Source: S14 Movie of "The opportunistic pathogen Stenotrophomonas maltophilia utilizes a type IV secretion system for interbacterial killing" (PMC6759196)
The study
The authors ask whether a type IV secretion system of the opportunistic pathogen S. maltophilia acts on other bacteria, and they test one candidate effector, Smlt3024, together with its candidate immunity protein, Smlt3025.

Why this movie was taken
Xanthomonas citri is used as a delivery strain. The strain, Δ8Δ2609-GFP, keeps an intact type IV secretion system but lacks nine of its own effector genes, so that a single added effector can be studied without lytic toxins. It carries a plasmid with the Smlt3025 (residues 45-333) and Smlt3024 genes. It is mixed on an agar pad at 28°C with E. coli that makes Smlt3025 (45-333) from its own plasmid; a companion movie uses E. coli with the empty plasmid. Phase contrast is overlaid with GFP: X. citri is green; E. coli has no stated fluorescent label and should be the dark rods. Single panel, one image every 20 min, clock in hours:minutes (00:00 to 04:40). Scale bar 2 µm.

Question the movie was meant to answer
How do E. coli cells carrying Smlt3025 grow and divide over time, when touching X. citri and when not?

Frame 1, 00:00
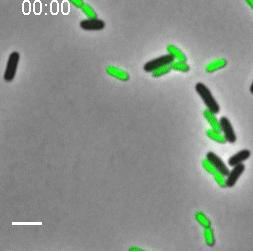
The system is a contact-dependent contest between two Gram-negative bacteria. In X. citri and its relatives, the type IV secretion system spans the donor envelope and passes effector proteins into a touching neighbour, and matching immunity proteins protect the producers. Here the GFP-labelled X. citri keeps the secretion machine but lacks nine of its own effectors, so Smlt3024 is the main cargo under test, and Smlt3025 from the same plasmid should shield the donors. The unlabelled E. coli also makes Smlt3025. In other work Smlt3024 directed to the E. coli periplasm inhibits growth [PMC6536674], so elongation and division are the readouts that matter, more than lysis. If Smlt3025 neutralises Smlt3024, touched E. coli should grow and divide about as well as untouched ones; the empty-plasmid companion movie is needed to show what protection prevents.

At the start, both species are sparse and look intact. The E. coli are smooth, evenly phase-dark rods about 1.5-2.3 µm long. Six already lie against X. citri, along their sides or at a pole, so delivery is possible, though transfer itself is not visible. One E. coli stands alone and serves as an in-field reference; another touches only E. coli. Some X. citri lie end to end, probably recently divided sisters. One frame cannot reveal growth rate.

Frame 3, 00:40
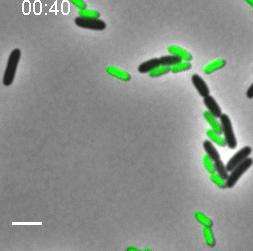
The E. coli carrying Smlt3025 grow and begin dividing while pressed against X. citri, as expected if the immunity protein blocks delivered Smlt3024. Over 40 minutes the contacted rods lengthen by roughly 25-40%, at least as much as the lone E. coli, which goes from about 2.0 to 2.5 µm. Three contacted cells now pinch at midcell into two similar halves, so their division machinery works and their chromosomes have probably segregated. One already showed a slight waist at 00:20. The lone cell has not constricted, most likely because of its cell-cycle stage.

X. citri elongates more slowly, so E. coli growth probably drives much of the rearrangement: the donor that touched one E. coli near its tip now lies along its flank, enlarging the contact. No E. coli has lysed. This is less than one doubling, however, and without proof of delivery, unhindered growth could also mean that little effector has arrived or acted yet.

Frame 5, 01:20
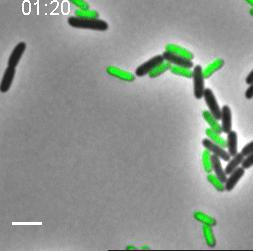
The E. coli with Smlt3025 complete their divisions and start another round of growth while still in contact with X. citri. The three pairs pinched at 00:40 are now distinct sisters that have pivoted apart, and each has lengthened, most by roughly 40%. So the newborn cells resume wall synthesis instead of dividing once and stalling. Two further contacted rods, one in the chain and one whose pole rests on a donor tip, constrict by 01:00 and form two cells each by 01:20.

The lone E. coli grows similarly, from about 2.5 to 3.5 µm, and is now pinched at midcell, which supports the earlier guess that it was simply behind in its cell cycle. A second E. coli with no donor neighbour, lying only against other E. coli, has also divided by 01:20. The donor-touching E. coli near the top edge lengthens about 30% without a waist, a modest lag that one cell cannot explain.

X. citri elongates more slowly, by perhaps 5-15%. As the chain extends and turns, its end cell wedges against two donors, one of which previously had no contact. Crowded E. coli look slightly paler, probably from phase halos, and none lyse. Protection by Smlt3025 fits, but effector delivery remains unproven.

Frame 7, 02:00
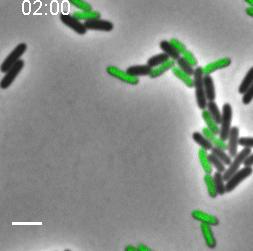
The E. coli carrying Smlt3025 keep cycling in contact with donors, and several of the cells born earlier in the movie now divide themselves. Six rods touching X. citri split in these 40 minutes, including one sandwiched between donors. Growth through a second cycle is stronger evidence for protection, because effector already taken up has had longer to act. The late E. coli at the top edge pinches by 01:40 and is two cells by 02:00, so its lag was probably just cell-cycle timing. The untouched pair separates by 01:40, slides side by side and lengthens about 25%, no clear advantage over contacted cells.

X. citri are active too: the donor above the sandwiched E. coli lengthens about 25% and develops a waist. Donor GFP dims, including away from E. coli, more likely from bleaching than injury. One crowded E. coli looks paler but keeps its outline and lengthens, so this is probably optical rather than lysis. Effector delivery is still only inferred.

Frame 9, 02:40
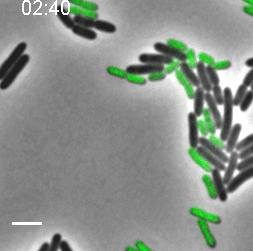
The E. coli carrying Smlt3025 continue through another growth cycle beside the donors. Both cells touching X. citri near the top edge lengthen, then divide to give four, while in the chain a rod already waisted at 02:00 separates by 02:20 and its neighbour divides by 02:40. Several undivided rods flanked by donors lengthen by about 45-55%, against roughly 30% in the untouched pair, so contact imposes no visible growth cost on them. A rod in the crowd that touches only E. coli divides by 02:20, about an hour after its birth, so such fast cycling does not depend on donors either. One long crowded rod reaches about 3.5 µm without a clear waist, probably late in its cycle.

X. citri is growing too: at least four donors near E. coli complete division, so the donor population also remains viable, as expected if its own Smlt3025 shields it. The paler crowded E. coli keep lengthening and one divides, which weakens lysis further. Since the start the isolated donors have lost some GFP signal and the crowded ones about twice as much, so bleaching probably contributes to both, with overlay contrast or dilution by growth adding to it. Effector delivery remains unseen.

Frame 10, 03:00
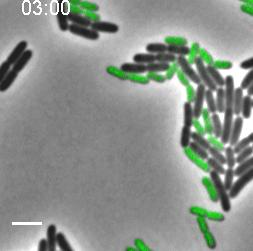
The E. coli carrying Smlt3025 go through a burst of divisions in the zone where donor contact is densest. Within 20 minutes, seven rods lying against X. citri constrict or split near midcell. They include all three in the upper fan and both rods flanked by donors, which become four cells. Similar-sized halves suggest normal septum placement and cell-wall synthesis, and the clustered timing probably reflects shared ancestry. The untouched pair also pinches now, about 80 minutes after its last separation, so most contacted cells are not lagging. One is: a cell born beside the fan around 02:00, with donors along both flanks, is still an unconstricted rod of about 2 µm while its sister is pinching.

The long crowded rod reaches about 4.4 µm and shows only a faint midcell narrowing. Its division may be slightly delayed, but its neighbours divide readily, so Smlt3024 need not be the cause.

The X. citri donor beside the chain splits, and two isolated donors now split or pinch, so donors proliferate with or without prey contact. No E. coli lyses. Protection remains the best fit, though delivery is still inferred.

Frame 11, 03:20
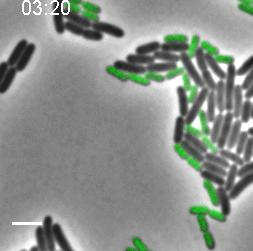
The E. coli carrying Smlt3025 finish the division burst and return to elongation, and the long crowded rod resolves the doubt about it. It grew to about 4.4 µm and has now split into two cells of roughly 3.0 and 2.4 µm, so its septation was late, not blocked. The rod beside the lower donors also divides, its daughters bending apart at the new poles. A cell in the upper chain and one at the top edge pinch at midcell.

The six sisters of the upper fan have separated and mostly lengthened by 10-30%, as have the two on the flank. The untouched pair is now four cells, so most contacted and free lineages still cycle alike. The exception is the lagging cell between the fan and the chain, still against donors: it reaches about 2.4 µm without a waist, some 80 minutes after its birth, although its sister has already divided.

The X. citri along the lower flank is now deeply waisted or divided. Donors are shoved and turned by the faster-growing E. coli, probably passively, which continually renews contacts. No cell lyses. Protection still fits, with delivery unseen.

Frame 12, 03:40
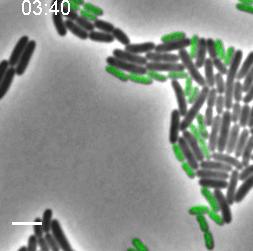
The E. coli carrying Smlt3025 keep building wall beside donors, and the two rods pinched at 03:20, one at the top edge and one in the upper chain, have both become separate daughters. A second top-edge rod divides, and so does a neighbour of the chain pair lying against donors, so septation completes despite contact. The six fan sisters lengthen by roughly 20-35%, against about 10-20% in the untouched cells, again showing no contact cost. One donor-touching chain rod reaches about 3.9 µm without a clear waist, probably just late in its cycle. The lagging rod between fan and chain also grows, to about 2.6 µm, but is still unwaisted some 100 minutes after birth.

Deeper in the chain, several rods split or constrict, but many no longer touch X. citri and so test protection less directly. A separate E. coli group that has grown into the field, with no donor neighbour in view, divides too.

Along the lower flank, the X. citri pair has parted into two cells. Two donors at the upper edge swing nearly upright with little growth, most likely turned by the expanding E. coli, while growth of the top-edge group carries its end cell up against the fan. No lysis is visible, and delivery remains inferred.

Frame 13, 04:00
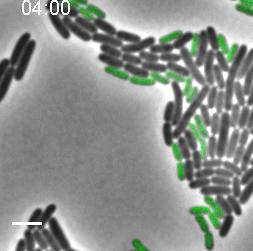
The E. coli carrying Smlt3025 enter another division burst where donors surround them, but one donor-touching cell breaks the pattern. Five of the six sisters in the upper fan split, including two lying directly along the row of X. citri; they were born only 40-60 minutes ago, so this cycle was no longer than their last. Along the flank, the outer rod and both rods lying between donors divide too, as do three of four rods stacked below them. The even halves and near-synchrony fit shared ancestry and normal septation. The untouched pair lengthens roughly 10-20% without dividing.

The exception is the rod between fan and chain, against an upright donor. It stays at about 2.6 µm, is still undivided about two hours after birth, and within 20 minutes turns paler than its neighbours while keeping its outline. Growth arrest with loss of cell density is the likeliest reading; incomplete neutralisation of Smlt3024 is one possible cause, but the movie reports no cause.

Two other donor-touching rods are long rather than arrested: the chain rod is now about 4.1 µm and bent, and the diagonal rod grows from about 3.1 to 4.0 µm. X. citri stays intact but elongates little, and expanding E. coli probably tilt the top donor. No lysis is visible; delivery remains inferred.

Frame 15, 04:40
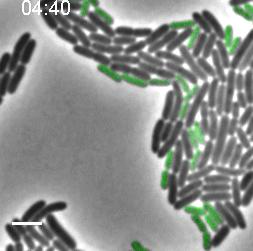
The E. coli carrying Smlt3025 clear two apparent exceptions but not a third. Both long donor-touching rods, the bent one and the diagonal one, divide by 04:20, and their daughters then lengthen, so septation was late rather than arrested. In the upper fan, the remaining undivided sister splits, and a curved rod on the flank separates beside donors. The newborn cells between the flank donors and in the stack below them elongate by roughly 30-50%, so they resume wall growth at once. One of the two upper untouched cells also divides, keeping free and contacted lineages in step.

The pale rod between fan and chain stays at about 2.6 µm, its length at 03:40, and has not divided since its birth around 02:00, while cells around it split and grow. It keeps its outline, so this is a lasting growth arrest without visible lysis.

X. citri shows no clear lysis but grows little. Trapped donors are turned and reshuffled, probably by E. coli expansion, which would renew contacts.

By the last clock time, most contacted E. coli lineages have completed about three cycles or more. This is what immunity to Smlt3024 would produce, with one arrested cell whose cause is unknown, but this movie shows neither delivery nor toxicity; the empty-plasmid companion must supply that contrast.

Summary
X. citri can pass effectors through its type IV secretion system into touching bacteria. Here the main cargo under test is Smlt3024, which inhibits E. coli growth when directed to the periplasm in other work [PMC6536674], and both the donors and the E. coli carry Smlt3025, the candidate immunity protein. Delivery itself is never visible.

At 00:00 six intact E. coli already lay against donors, and one stood alone. Contacted rods began pinching by 00:40, had formed separate daughters by 01:20, and many divided again around 02:00 and 03:00. Two-thirds of the way through, E. coli already formed a packed monolayer, with a further burst of divisions at 04:00. Long rods that looked stalled split at 03:20 and 04:20. One rod flanked by donors did not: born around 02:00, it stopped elongating at about 2.6 µm by 03:40, turned pale by 04:00 and was still undivided at 04:40. The founder of the upper fan went through four rounds of division, while the lone founder's lineage completed two and, in at least one cell, a third. No E. coli visibly lysed.

X. citri also divided but more slowly. The expanding E. coli probably pushed donors into rows and pockets, renewing some contacts while leaving many daughters without any donor neighbour.

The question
E. coli carrying Smlt3025 elongate and divide repeatedly while touching X. citri, with one exception at about the same pace as untouched cells. The 00:40–01:20 frames show first divisions, 02:00 second-cycle divisions, 03:00–03:20 and 04:00 bursts beside donors, and 04:20 the resolution of late dividers. The lone lineage pinches at 01:20 and 03:00 and divides again by 04:20. Contacted fan cells divide about every 60 minutes, but a crowded rod touching only E. coli also does so, so donors need not explain the speed.

The movie clearly answers how contacted cells behave, but compares them less fully with free cells, because only one isolated lineage is followed from the start. In the empty-plasmid companion, one E. coli already touching a donor never visibly elongates or divides in 4 h 40 min, and the other contacted E. coli increase only about 1.6- to 2.3-fold in area, while an initially untouched one grows about fourfold or more. None visibly lyses, so slowed growth, not lysis, is the effect that Smlt3025 appears to prevent. One field per condition, with delivery unseen, supports protection without proving it.

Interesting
1. One donor-flanked E. coli arrests despite Smlt3025, while its sister's descendants keep dividing. Incomplete neutralisation of Smlt3024, low Smlt3025 in that cell, or unrelated damage could explain it. The arrest is clear; its cause is not. A permeability dye and an Smlt3025 level reporter, with secretion-deficient donors, would separate these.

2. Septation is late in a few long rods that touch donors or lie near them, which reach 4.0–4.4 µm before dividing. This could be ordinary variation, crowding, or incomplete neutralisation. They keep elongating, unlike the arrested cell. Labelled FtsZ, compared across contact, Smlt3025 dose and secretion-deficient donors, would separate these.

3. Growing E. coli outnumber and partition the donors, so many interior daughters lose contact by 03:40–04:40. Protection could therefore reinforce itself by lowering later exposure. The loss of contact is fairly certain; its protective value is a guess. Contact maps per lineage, with growth-matched strains or varied mixing ratios, would test it.

